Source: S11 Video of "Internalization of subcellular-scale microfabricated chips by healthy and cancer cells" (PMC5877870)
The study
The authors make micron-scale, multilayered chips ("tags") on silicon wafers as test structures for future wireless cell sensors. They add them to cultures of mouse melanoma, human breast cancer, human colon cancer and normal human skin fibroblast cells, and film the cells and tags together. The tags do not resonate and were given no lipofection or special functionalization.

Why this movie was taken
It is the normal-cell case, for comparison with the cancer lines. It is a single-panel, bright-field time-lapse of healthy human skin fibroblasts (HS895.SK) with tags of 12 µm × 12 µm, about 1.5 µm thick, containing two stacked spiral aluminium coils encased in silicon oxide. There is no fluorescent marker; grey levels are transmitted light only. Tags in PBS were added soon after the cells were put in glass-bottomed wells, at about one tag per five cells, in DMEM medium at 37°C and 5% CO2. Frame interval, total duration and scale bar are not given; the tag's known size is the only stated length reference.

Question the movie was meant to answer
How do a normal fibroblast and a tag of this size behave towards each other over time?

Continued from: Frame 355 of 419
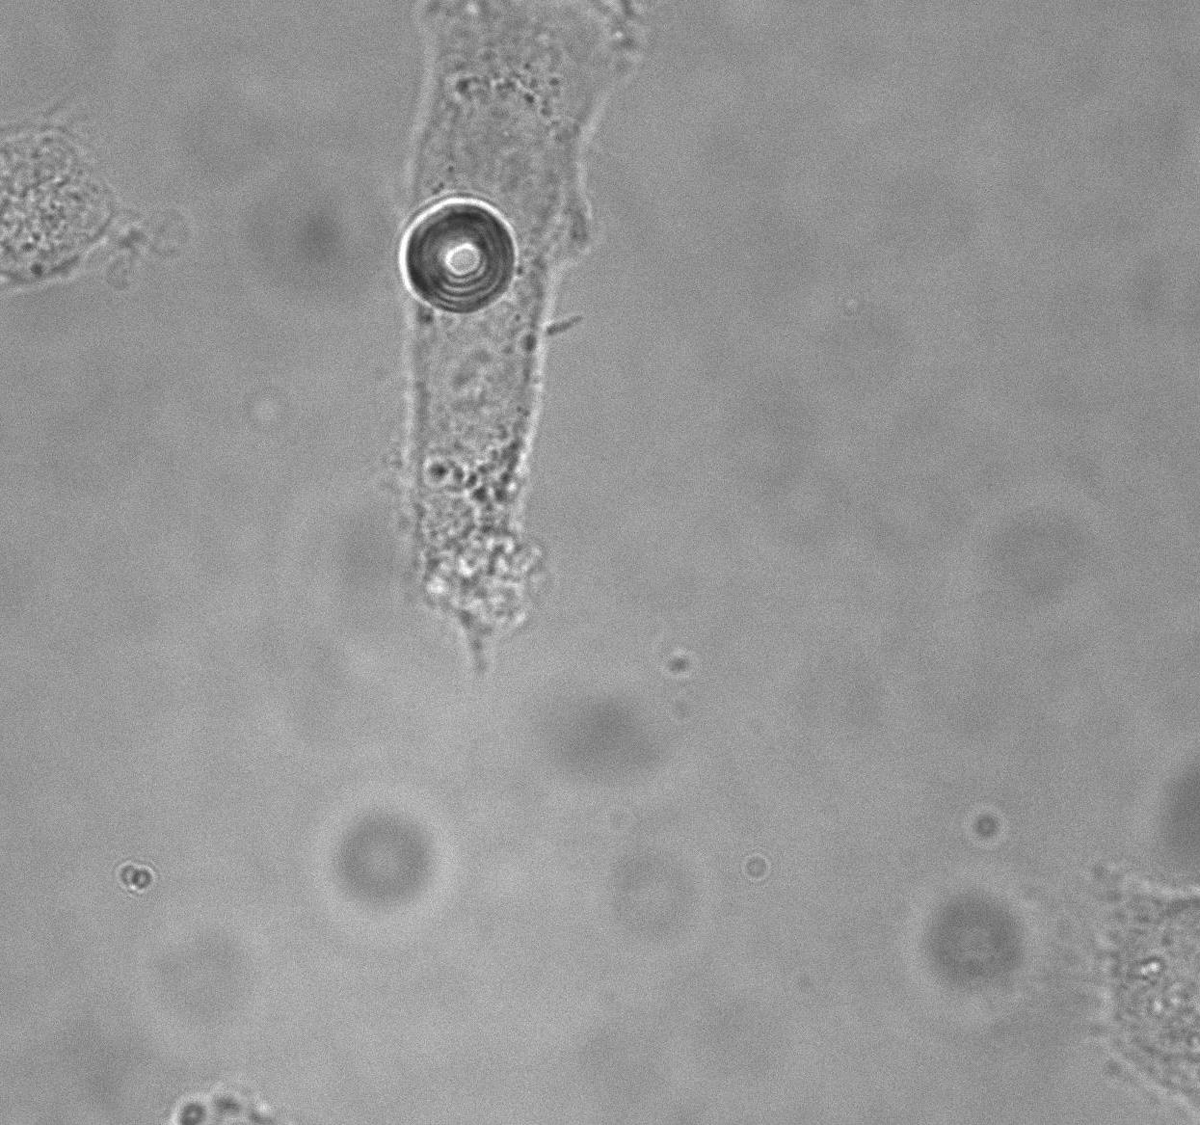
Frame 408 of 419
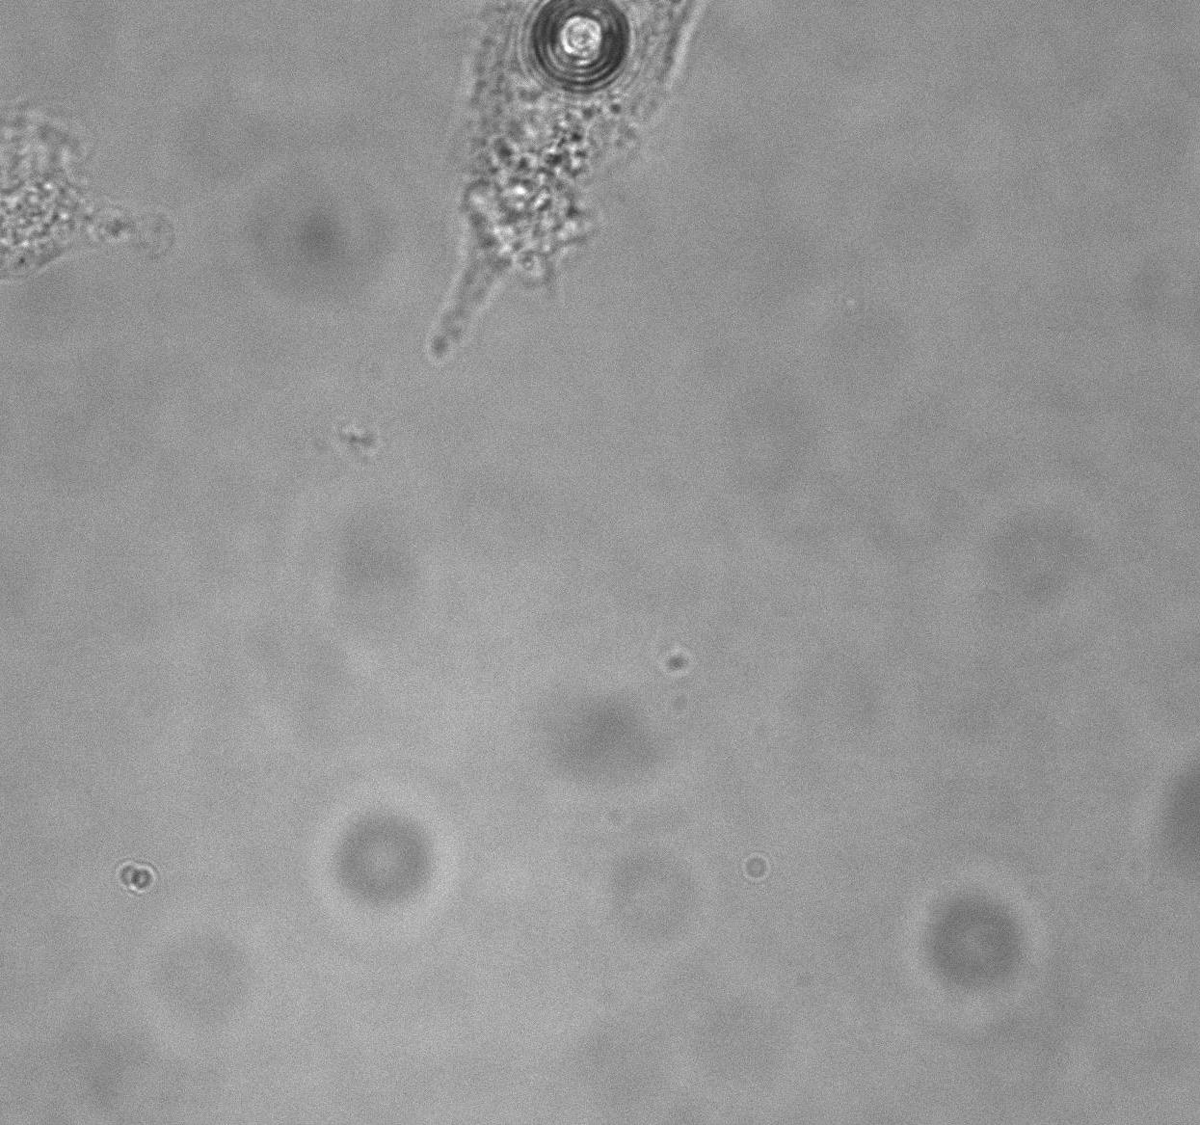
The rear of the tag-carrying column pulled up quickly, then stalled on a new tail. First the old tail stretched thin and disappeared, and the granular rear surged about 35–40 µm, probably as actomyosin tension overcame the remaining adhesions. A second tail then formed at a different angle. Its tip stayed within a few micrometres while the rear almost stopped, suggesting fresh anchorage. A lumpy knob formed at that tip, thinned at its neck and pinched off as the tail drew back, then drifted about 5 µm before lying still. The tail therefore shed a piece of itself, probably torn from an adhesion under tension.

The tag advanced about 28 µm, mostly before the stall, then slipped back about 2 µm. It moved and paused with the rear, which closed up behind it, supporting firm coupling to the cell body. The plate now lies well within the narrowed outline rather than bulging one flank. This fits internalisation, but an adherent surface plate could look the same. Whether this rear belongs to the tagged cell or to the smallest cell behind it stays unsettled.

The tag-free largest cell also withdrew from view, so migration does not depend on carrying a tag. The spindle held its place.

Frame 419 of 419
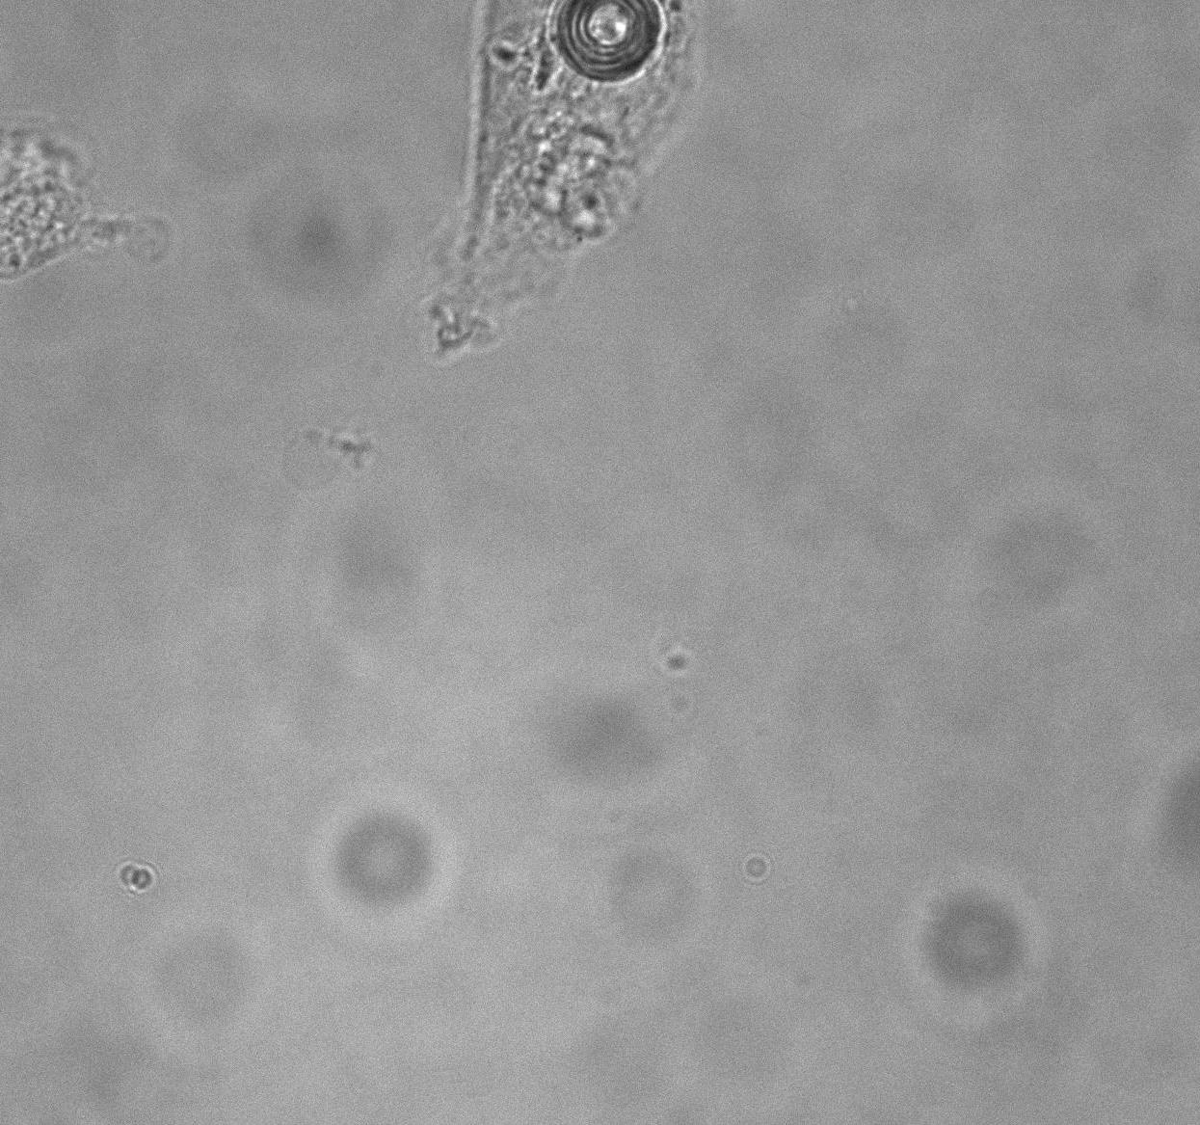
The column's rear has stopped withdrawing and is spreading again. A ruffled sheet first pushed out from the granular rear body beside the held tail; a frame or so later the tail's end splayed into short, finger-like projections, and the sheet filled in between them, ending in a ruffled tip close to the old anchorage. Actin assembly and new adhesions have probably replaced contraction at this end, which could mean a pause or a polarity change; the front is out of view. One flank has become straight and taut, suggesting tensioned actin between adhesions.

The plate paused, then advanced 3–4 µm, as the granular region thinned. It stays face-on within the outline, so it was held through rounding, spreading and crawling without visible harm to the cell. Bright-field overlap cannot prove internalisation, and this is one tagged cell, probably moving with a joined neighbour.

The shed tail fragment stayed put beside a faint, round membrane about 7 µm wide, so it is now stuck to the glass. The tag-free spindle cell kept its place and blebbed stalk.

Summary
Skin fibroblasts recover from suspension as adhesion and actin protrusion overcome cortical tension; actomyosin then pulls the rear forward. No frame interval is given, so times are frame numbers. At frame 1 the cells are round, and one touches the tag. They bleb through about frame 18, and by frame 7 the tag overlaps its cell nearly face-on. By frame 44 the larger tag-free neighbour and the smallest cell are spreading, while the tagged cell's ruffled skirt borders nearly the whole rim. Around 84–88 a granular body merges with, or slides over or under, the smallest cell. The isolated tag-free cell keeps blebbing until it leaves view in a single stage shift (143).

Between frames 121 and 185 the tagged cell contracts and the tag tips upright inside its round outline. It relaxes near 190, is pressed by the smallest cell from about 208, puts out a new front near 216, and the tag tips flat at 224–230. From 249 to 408 the tagged cell and, probably, the smallest cell behind it move as one long column: the front advances, the rear retracts, and the plate travels between two nucleus-like ovals. At frame 419 the rear is spreading again.

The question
The movie answers this partly. One fibroblast kept one tag from frame 1 to 419, through rounding, spreading and crawling, so lasting attachment is clear. The tag did not visibly prevent spreading (frames 44, 249) or migration (249–408), and tag-free cells behaved similarly, so obvious acute harm is unlikely. The plate changes orientation with the cell and is carried by it.

Uptake is not settled. The rim skirt (44), the crescent of cell closing over the outer face of the upright tag (146–185) and the plate lying well inside the outline (408–419) fit internalisation, but a plate bonded to or standing on the cell would look similar, the outer cover was only a sliver by 196, and a neighbour overlapped it from about 208. One tagged cell, probably joined to a neighbour, cannot establish typical behaviour, uptake frequency or a difference from cancer cells.

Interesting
1. The plate stands up when its cell rounds and lies flat after it spreads (121–249). In the study's other fibroblast recording (S12), a longer tag also turns edge-on in rounded cells and shows its broader face in spread ones. It may report cortical tension and cell height. Fairly sure of the association, less of the cause, since here it tipped flat while a thick neighbour pressed on it. Test: blebbistatin, with confocal imaging of membrane, actin and tag reflection, on single isolated cells.

2. The plate slows and moves with the rear, and gains on the front (302–408), while nucleus-like ovals lie on both sides of it (about 316–362). It may sit at the junction of two cells moving in tandem, or in a fused cell, held in a vesicle or by surface adhesions. Fairly sure of the coupling, moderately sure of two nuclei, unsure of the route. Test: nuclear label, two membrane colours to mark the two cells, LAMP1, and an outside-only membrane stain.

3. The tail tip pinches off a fragment (392–397) that later lies beside a faint round membrane about 7 µm wide. It is probably torn tail membrane; migrasomes are about 0.5–3 µm [PMC9817827], so this is larger. Fairly sure it came from the tail, less sure what it is. Test: membrane and TSPAN4 labels, comparing tagged and untagged cells.

